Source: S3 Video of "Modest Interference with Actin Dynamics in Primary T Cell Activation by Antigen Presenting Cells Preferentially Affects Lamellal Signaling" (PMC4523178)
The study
The authors film primary mouse CD4+ T cells (5C.C7 TCR transgenic, primed in vitro) as they meet antigen-presenting cells (CH27 B cell lymphoma cells loaded with 10 µM MCC agonist peptide), and test how T cell actin dynamics relate to where signalling molecules localise and how active they are.

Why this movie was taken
It is a representative example of a T cell treated with 40 nM Jasplakinolide, a drug that stabilises F-actin (10 min pretreatment, then kept in the medium). The T cell expresses PLCδPH-GFP, a sensor for the membrane lipid PIP2. The caption describes DIC on top and, below, a top-down maximum projection of the 3D GFP fluorescence in false colour (blue low, red high). The two frames checked show only a greyscale DIC-like view, so the fluorescence panel may be missing from this copy. 41 frames, acquired every 20 s at 37°C with a 40x objective; played at 2 frames per second. No scale bar or clock is visible in those frames.

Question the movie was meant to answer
When a drug-treated T cell contacts an antigen-presenting cell, how is the PIP2 sensor distributed in the T cell over time?

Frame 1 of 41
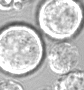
A CD4+ T cell is about to be tested on whether it can build an immune synapse while its actin turnover is damped. The large, round, granular cells are probably CH27 B cells presenting MCC peptide on MHC class II. The smaller cell between them is probably the T cell, judging by size alone, since no fluorescence is visible here to confirm it.

In untreated T cells, TCR engagement drives actin polymerisation, which spreads the T cell over the presenting cell within a minute or two, and continual filament disassembly lets that network be remodelled. PIP2 in the plasma membrane anchors actin regulators and is the substrate that PLCγ cleaves into IP3 and DAG, for calcium and PKC/Ras signalling. PLCδPH-GFP binds PIP2; in untreated 5C.C7 T cells meeting CH27 cells it gathers mainly in a deep actin-rich lamellum behind the interface, largely within the first three minutes (PMC4523204). Jasplakinolide stabilises filaments against disassembly and should slow remodelling.

At this point no synapse is evident. The putative T cell is nearly spherical, with no clear leading edge or uropod. It lies close to the large cell above it and a granular neighbour below, yet flattens against neither. This rounding could reflect the drug or simply a resting, unattached cell. The PIP2 distribution itself cannot be read from this transmitted-light view.

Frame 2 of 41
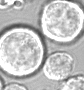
The putative T cell has shifted away from the presenting cell above it and toward the large one beside it, so its likely partner is now that lateral neighbour. Allowing for the small shift shared by all the cells, it moved roughly a quarter of its own diameter in 20 s. A gap has opened on the upper side, while its flank now meets the margin of the lateral cell. The earlier closeness to the upper cell was therefore not a stable adhesion.

The T cell could be crawling, which would mean that 40 nM Jasplakinolide leaves some actin-driven motility intact. But it stays rounded, with no lamellipodium or uropod, so settling or gentle flow could equally have carried it. Its side facing the lateral cell looks slightly straightened, perhaps from early contact, but it has not spread over that cell as a mature synapse would require. TCR engagement cannot be judged yet.

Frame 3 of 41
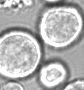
The putative T cell is still moving without committing to a partner. Relative to its neighbours it has travelled about another fifth of its diameter, further from the upper cell and down along the flank of the large lateral cell. That cell remains its nearest candidate partner, but a narrow gap still separates their margins. The straightened side noted earlier has not widened into an interface, so it was weak evidence for contact.

The T cell's outline is smaller and more angular, with a much thicker bright rim. It may have contracted or rounded up, but a 20 s change this large more probably means it rose or sank relative to the focal plane, since its neighbours' rims changed less. A cell that shifts in height this easily is probably loosely attached. Drifting or rolling therefore explains the motion at least as well as crawling, and no lamellipodium is visible. Any effect of Jasplakinolide on spreading remains untested until a stable contact forms.

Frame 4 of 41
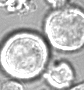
The putative T cell has stopped drifting and become active at its surface, on the side facing the large lateral cell. Once the shift shared by the whole field is discounted, it barely moved relative to its neighbours. Its smooth outline has broken up, though: a short, blunt projection reaches to, or almost to, the lateral cell's margin, and the surface above it is indented and ragged.

This is the first shape change that drift or focus cannot easily explain, although focus has shifted too. The projection is probably an actin-driven protrusion probing a possible partner, which would mean 40 nM Jasplakinolide leaves some polymerisation intact. A pressure-driven bleb, where membrane detaches from the cortex, could look similar, and persistence over the next frames would help separate them.

Contact is at most a small point, without the broad flattened interface of a synapse. TCR triggering and PIP2 redistribution remain unreadable without the GFP signal.

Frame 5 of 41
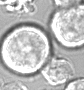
The putative T cell is converting its point contact into a broader attachment to the large lateral cell, the first step here that looks like the start of an immune synapse. Relative to that cell, it has moved closer by roughly a fifth of its diameter. The blunt projection has been absorbed into a wide face that follows the partner's curve for about half the T cell's width, and the gap between them has largely closed. The lateral cell stays round, so the T cell is doing the deforming.

Widening within 20 s favours actin-driven spreading, probably helped by integrin adhesion, over an isolated bleb. If so, 40 nM Jasplakinolide still permits some protrusion, and the damage, if any, may lie in later remodelling. Part of the flatter look comes from a focus change, since the rim has thinned and the interior is clearer. Whether TCR signalling has begun, or PIP2 has shifted toward the interface, cannot be seen.

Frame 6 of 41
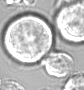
The putative T cell keeps its attachment to the large lateral cell but does not flatten further, so the nascent synapse is holding rather than maturing. Discounting the shift shared by the field, its body has moved about a sixth of its diameter around the partner's flank, away from the upper cell, without drawing closer. The partner's interior appears to turn the same way, so the T cell may have been carried and the adhesion need not have slipped.

The lower edge of the contact now ends in a small knob pressed along the partner, with a notch separating it from the rest of the T cell. The knob probably comes from the corner of the earlier flat face: either its actin-rich edge keeps advancing, or the cell body is rounding up and leaving an adherent edge behind. The rounder outline and slightly narrower interface lean toward the second, though a focus change may contribute. Weak later spreading would fit Jasplakinolide limiting filament turnover, but one cell over 20 s cannot show it. PIP2 remains unreadable.

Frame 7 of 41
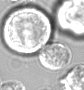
The putative T cell is consolidating its attachment to the large lateral cell, so the nascent synapse is advancing again after its pause. Once the shared shift of the field is removed, the T cell has moved closer by less than a tenth of its diameter. The knob and notch at the lower edge are gone, leaving a smooth flank pressed against the partner over roughly a third to half of the T cell's width. The partner's bright rim is interrupted there, as expected if the two membranes are now closely apposed.

Because the cell body has filled in behind the knob, the knob was more likely an adherent leading edge than a remnant left by rounding up, as I had leaned towards. Actin-driven spreading with integrin adhesion would explain this, implying that 40 nM Jasplakinolide has not blocked early contact growth. The T cell also looks broader, but a focus change probably contributes. No TCR signalling or PIP2 redistribution can be read here.

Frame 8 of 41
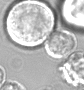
The putative T cell keeps its hold on the large lateral cell while sliding around it, so the adhesion is firm enough to persist but not yet anchored in place. Relative to that partner, it has swung about a fifth of its own diameter back toward the upper cell, reversing its earlier slide, and drawn only marginally closer. The contact face still spans roughly half the T cell's width, and the partner's bright rim remains interrupted there.

The granular lower neighbour shifted upward almost as much, leaving its margin almost touching the T cell. It may be pushing or pulling the T cell, so the slide need not be crawling. Gradual loss of mobility is expected as TCR signalling strengthens integrin adhesion, but this contact shows no such arrest.

The T cell has not spread further. That would fit Jasplakinolide slowing actin remodelling, yet a weakly triggered cell could look the same. The interior looks smoother, probably from a focus change. PIP2 remains unreadable.

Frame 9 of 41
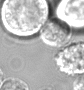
The attachment between the putative T cell and the large lateral cell is now holding under displacement. The two cells move together by roughly 0.4 of the T cell's diameter relative to the cells at the lower left, while their relative position changes little. The sliding seen in the previous notes has paused, and the contact stays roughly as wide as before. Integrin adhesion probably helps, but the granular neighbour moved along too, so shared drift may have put little load on the contact.

The upper cell did not follow, so the gap has closed by roughly a third of a T cell diameter. That cell now adjoins or partly overlies the T cell's upper side. Its optical halo darkens that flank, so the flattening there is not evidence of a second synapse. If both cells present MCC peptide, the T cell could engage both.

No further spreading is evident, which still cannot separate Jasplakinolide from weak triggering.

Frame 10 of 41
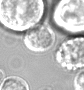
The putative T cell has let go of its position but not of its partner, swinging around the large lateral cell by about half its own diameter, its largest such move so far. Centre-to-centre spacing hardly changed, and the upper flank still lies against the partner along roughly half the T cell's width. The attachment therefore keeps shifting along the surface, and the pause in the last note was brief. Crawling on labile integrin bonds would explain this, but so would the partner rotating and carrying the T cell, or a push from the upper cell, which moved down.

A gap now separates the T cell from both the upper cell and the granular neighbour, and the flank that was shaded has a rounded rim again, so no stable second synapse had formed there. The T cell's upper end tapers between the two large cells, perhaps a trailing tail or tether, although their overlapping halos could exaggerate it. Twenty seconds cannot tell whether Jasplakinolide or weak triggering keeps the contact mobile.

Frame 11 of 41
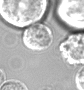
The putative T cell stays attached to the large lateral cell but rounds up, so the contact persists without maturing into a spread synapse. The tapered upper end is gone, replaced by a smooth, convex outline. If it was a real tail or tether, it has been retracted or has let go; the overlapping halos are the other explanation.

The lateral cell, upper cell and granular neighbour moved off roughly together, while the T cell followed only partly. It therefore swung about a sixth of its diameter further around its partner, away from the upper cell, at nearly unchanged centre-to-centre spacing. Adhesion probably holds the pair together while its bonds slip or turn over. Because the partner did much of the moving, this need not be crawling.

Rounding suggests that cortical tension outweighs protrusion here, which could reflect Jasplakinolide limiting actin turnover or simply weak TCR triggering. The clearer interior probably reflects focus, and PIP2 remains unreadable.

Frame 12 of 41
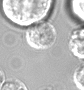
The attachment between the putative T cell and the large lateral cell holds while the nearby cells leave, the best sign so far that these two are selectively bound. The pair moves together by roughly a sixth of the T cell's diameter relative to the cells at the lower left, and their relative position barely changes. The upper cell and the granular neighbour travel two to three times further, clearly widening their gaps from the T cell. In frame 9 the granular cell moved along with the pair, so shared drift was a reasonable explanation; here it is a weaker one. Integrin adhesion, perhaps reinforced by TCR engagement, probably keeps them together.

The sliding has paused, but an earlier pause lasted only one interval, so this need not be anchoring. The T cell stays round, with a contact about as wide as before and no further spreading. Adhesion without spreading fits damped actin turnover under Jasplakinolide, but weak triggering fits too. PIP2 remains unreadable.

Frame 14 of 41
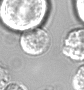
The pairing between the putative T cell and the large lateral cell outlasts another move, so adhesion is holding without the T cell spreading. Both cells stay nearly still at first. Over the second 20 s they shift together by about a fifth of the T cell's diameter, while their relative position changes by less than a tenth. The upper cell does not keep pace and its gap widens, which strengthens the case for a real bond, probably through integrins.

The T cell stays round. Its contact edge now meets the partner at a sharper corner, so the interface may be slightly wider, but overlapping halos and focus could produce the same look. A stable, poorly spread contact fits stabilised actin under Jasplakinolide or weak triggering equally well.

The granular neighbour is the cell changing shape: blunt lobes separated by clefts push out on the side facing the T cell without reaching it. These are probably blebs, perhaps a sign of stress, though rotation could contribute. PIP2 remains unreadable.

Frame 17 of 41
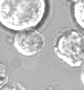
The T cell and its large partner stay bound, and their interface is probably broadening slowly without the rapid spreading of a strong synapse. By the end of this minute the T cell's near face is flatter, with clearer corners where it meets the partner, and spans perhaps two thirds of its width. The body is slightly shallower and broader. The T cell also shifts about a tenth of its diameter around the partner, but the partner's granules turn by a similar angle, so the contact is probably being carried round rather than slipping. Integrin binding plus residual actin protrusion could explain this; slow spreading fits Jasplakinolide, but also weak triggering, and overlapping halos blur the edges.

The granular neighbour is far more active. Its lobes give way to a clear blister, then a low-contrast cap outside its bright margin. This turnover favours blebbing, or possibly ruffling, over rotation alone. If these are blebs, pressure lifts membrane off the cortex, perhaps from stress. They do not reach the T cell, and PIP2 remains unreadable.

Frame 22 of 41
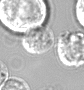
The T cell first swings out and back around its large partner, then presses more closely against it, so the synapse is tightening while the pair still shifts. In the first 40 s it travels about a third of its diameter around the partner toward the upper cell, then gives back roughly half of that in the next 40 s. The partner's granules turn the same way on the outward swing, by about half the angle, so the two cells partly rotate together and the rest is slip, pivoting or crawling. Midway the T cell looked rounder, with a narrow pale zone between the cells, possibly a bridging protrusion, though a focus change contributes. In the last 40 s that zone gave way to a ragged, close interface where the T cell now overlaps the partner's margin and breaks its bright rim.

The T cell may be indenting its partner, spreading over it, or simply tilting beneath its edge. Either of the first two would need actin-driven protrusion to survive 40 nM Jasplakinolide. The broadening noted earlier was therefore not steady.

The granular neighbour's outer cap has gone and its lower margin has smoothed, while irregular lobes persist on its upper side. Such turnover still suits blebbing or ruffling. The T cell now lies closer to it but has not clearly engaged it. PIP2 remains unreadable.

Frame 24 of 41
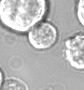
The T cell loosens its broad hold and rounds up again, so the tightening in my last note was not a lasting step toward a mature synapse, and part of that overlap was probably tilt or focus. Over the first 20 s it still lies broadly against its partner while its far side thins and fades toward the granular neighbour. By the end its body is compact and circular, and the contact has narrowed from about three quarters of its width to just over half. A heavier rim shows that focus also changed.

The T cell keeps its distance from the partner's centre while swinging about a quarter of its diameter around it. The partner's granules turn the same way by about half that angle, nearly all in the first 20 s, so rotation of the pair carries part of the move and slip or rolling the rest. A small speck beside the contact may be membrane left by a retracting edge, or debris. Cortical tension probably outweighs protrusion; Jasplakinolide or weak triggering could explain why spreading is not sustained.

The lobed neighbour comes nearly into contact, then separates freely, arguing against a second synapse. PIP2 remains unreadable.

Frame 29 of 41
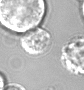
The T cell and its large partner rock one way and then back as a pair, and the T cell then spreads broadly again, so the synapse is widening on a contact that holds its place. The T cell first moves about a tenth of its diameter around the partner, then swings about 0.4 of its diameter back over the last 60 s, with little change in spacing. The partner's granules turn the same way in both phases, at least about as far, so the T cell is mostly carried rather than slipping. By the end the compact, circular body has become lower and angular, with a flat face and a dim shoulder following the partner's margin across perhaps two thirds of its width. The rounding in my last note was therefore transient.

Repeated spreading and rounding probably means that residual actin protrusion competes with cortical tension, so the cortex is not frozen by 40 nM Jasplakinolide; whether it is slowed cannot be read from this cell alone. A thin, pale border also develops on the T cell's far side. It could be a clear bleb or a thin lamella, but tilt or focus could mimic it.

The granular neighbour nears the T cell and again leaves freely, while a fresh pale cap forms on its upper side. PIP2 remains unreadable.

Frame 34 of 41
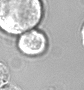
The T cell and its large partner remain a stable but unspread pair, now about ten minutes after their first broad contact. The T cell loses its low, angular shape within the first 20 to 40 s and becomes nearly circular, so the widening in my last note did not last. It swings about a sixth of its diameter around the partner in the first 20 s, then back over the next minute, leaving little net displacement. The partner's granules turn the same way by nearly the same angle each time, so the pair is rocking as a unit and the contact itself appears to stay put. The near face stays pressed to the partner across roughly half its width. The final thick rim, and the apparent shrinkage with it, mainly reflect focus.

Integrin adhesion probably resists separation while cortical tension rounds the T cell; Jasplakinolide or weak TCR triggering could limit sustained spreading. The far-side border vanishes at once and a similar fringe returns as focus changes, so it was probably optical rather than a bleb or lamella.

The granular neighbour loses its pale cap and moves well away without pulling the pair apart. PIP2 remains unreadable.

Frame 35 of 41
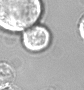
The T cell swings around again without letting go, and its large partner turns with it, so this contact holds its place while the pair rotates. The T cell moves about a sixth of its own diameter around the partner's centre in 20 s, while the spacing between the two cells hardly changes. Granules inside the partner turn the same way at least as far, by roughly 12°, and those inside the T cell turn similarly. The pair is therefore probably turning as one body, perhaps pushed by flow, rather than the T cell crawling.

The T cell stays nearly circular and its contact remains somewhat under half its width. The cleft at the leading edge looks wider, while the trailing corner stays tightly apposed to the partner, which may mean it is tilting slightly on that edge. Integrin bonds probably keep the pair together. Failure to spread still fits either Jasplakinolide or weak triggering. The rim thins again, supporting focus as the cause of the earlier apparent shrinkage. PIP2 remains unreadable.

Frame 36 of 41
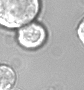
The T cell swings back, so its last move was part of a rocking motion rather than steady travel. It reverses by about a tenth of its diameter in 20 s, with little change in spacing, and its own granules turn by a similar angle; the partner may turn back slightly too, though less clearly. The pair also moves together by about a quarter of that diameter relative to both the lobed neighbour and a separate granular cell below, so the bond, probably integrin-based, holds against what drifts past it.

The corner that looked pinned in the last note no longer abuts the partner so tightly, which weakens the idea that the T cell was tilting on it. Its near face is a little flatter, with a pointed corner beside the remaining cleft, and spans about half its width. That could be slight protrusion, but the thicker rim shows that focus changed. Sustained spreading is still absent, which Jasplakinolide or weak triggering could explain.

A speck beside the contact keeps pace with the pair, so it may be attached membrane, although it lies where the two cells' halos cross and could be optical. PIP2 remains unreadable.

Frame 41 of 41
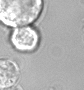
The T cell ends the movie still bound to its large partner, about twelve minutes after their first broad contact. It swings back and forth by up to about a fifth of its diameter during the first 40 s, then travels one way around the partner's centre for the last 60 s, fastest at first. That last run covers about 0.45 of its diameter, a net shift of about a third over the interval, with little change in spacing. It brings the T cell to about the position it held near frame 17, so this may be one longer swing. The partner's granules turn the same way over the run, by roughly half to two thirds of the angle, so rotation of the pair explains much of it; some slip or crawling on labile integrin bonds may add the rest.

The T cell's near face flattens in the last 40 s, opening its rim toward the partner over about half its width. Residual actin protrusion may be widening the contact again, though focus contributes. The speck beside the contact is gone, so it was probably optical.

The lobed neighbour drifts almost out of view, and the granular cell below leaves and returns; neither engages the T cell. Persistent but unspread adhesion fits Jasplakinolide or weak triggering; without the GFP view, the PIP2 question stays unanswered.

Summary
Normally, a CD4+ T cell that recognises peptide-MHC polymerises actin to spread over the presenting cell, then remodels that network as TCR signalling and integrin adhesion mature. Jasplakinolide stabilises F-actin and should slow this turnover. Here the putative T cell, identified only by its size and behaviour, first drifted as a rounded, loosely attached cell (0 to 40 s). It reached toward the large lateral cell, probably a CH27 B cell, at 1:00 and formed a broader contact by 1:20. The pair stayed together until the movie ended at 13:20, even when nearby cells moved away (3:40 to 4:20). The T cell swung back and forth around its partner, notably at 3:00, 5:20 to 6:00, 8:20 to 9:20 and after 12:20. From about 5:20 the partner's granules turned in step with most of these swings, so the pair was largely rocking as one body and the contact was firmer than the swings alone suggest. The T cell flattened around 5:20, 7:00 and 9:20, but rounded up by 7:40 and again by 10:00. Integrin adhesion probably held the pair while protrusion competed with cortical tension. Focus changes accentuated some of these shape changes.

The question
This copy does not answer the question at all. No frame contains the GFP projection, so PLCδPH-GFP cannot be located in the T cell, and neither PIP2 accumulation at the interface nor its loss can be inferred from transmitted light. In untreated 5C.C7 T cells meeting CH27 cells, this sensor gathers mainly in a deep lamellum behind the interface, largely in the first three minutes of coupling (PMC4523204). The matching window here would be about 1:20 to 4:20 (frames 5 to 14). The movie gives only the cellular setting. First broad contact comes at frame 5, a persistent contact is visible in frames 6, 11 and 24, and the pair is still bound at frame 41. Jasplakinolide at 40 nM therefore did not prevent this cell from making a lasting attachment. The cell stayed about as long as it was wide and showed no clear uropod, whereas untreated T cells in the same system are elongated at coupling, with a length to diameter ratio of 1.35 that settles near 1.2 (PMC4523204). The drug need not be the cause: in the study's SLP-76 and Themis movies, T cells given the same dose do elongate, and one crawls in with a lamellipodium and uropod. Weak triggering or variation between cells could explain the difference.

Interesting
1. The bound pair seems to rock as a unit. Between frames 17 and 41 the T cell's 20 s swings and the rotation of the partner's granules correlate at about 0.8, the partner turning about three quarters as far, and the T cell's own granules turn similarly. I am fairly confident that rotation explains most of the movement, and less sure about the remainder. The large swing at frame 10 is the best candidate for true slip, because the granules could not be matched there. Beads on the partner's surface and LFA-1 imaging, with and without drug, would test this.

2. The T cell alternates between flattening against its partner and rounding up (flatter around frames 22 and 29, rounder at 24 and 34). Residual protrusion may compete with cortical tension. Confidence is moderate to low, because focus also changed. 3D membrane and F-actin imaging, plus myosin inhibition and a Jasplakinolide dose series, would test it.

3. The granular neighbour repeatedly forms and loses lobes and pale caps (frames 14 to 29). These suggest blebbing, from stress or an altered cortex, or ruffling. Changing surface activity is fairly certain, its nature is not. Annexin V, a viability dye and an F-actin reporter, compared with untreated cells, would help.

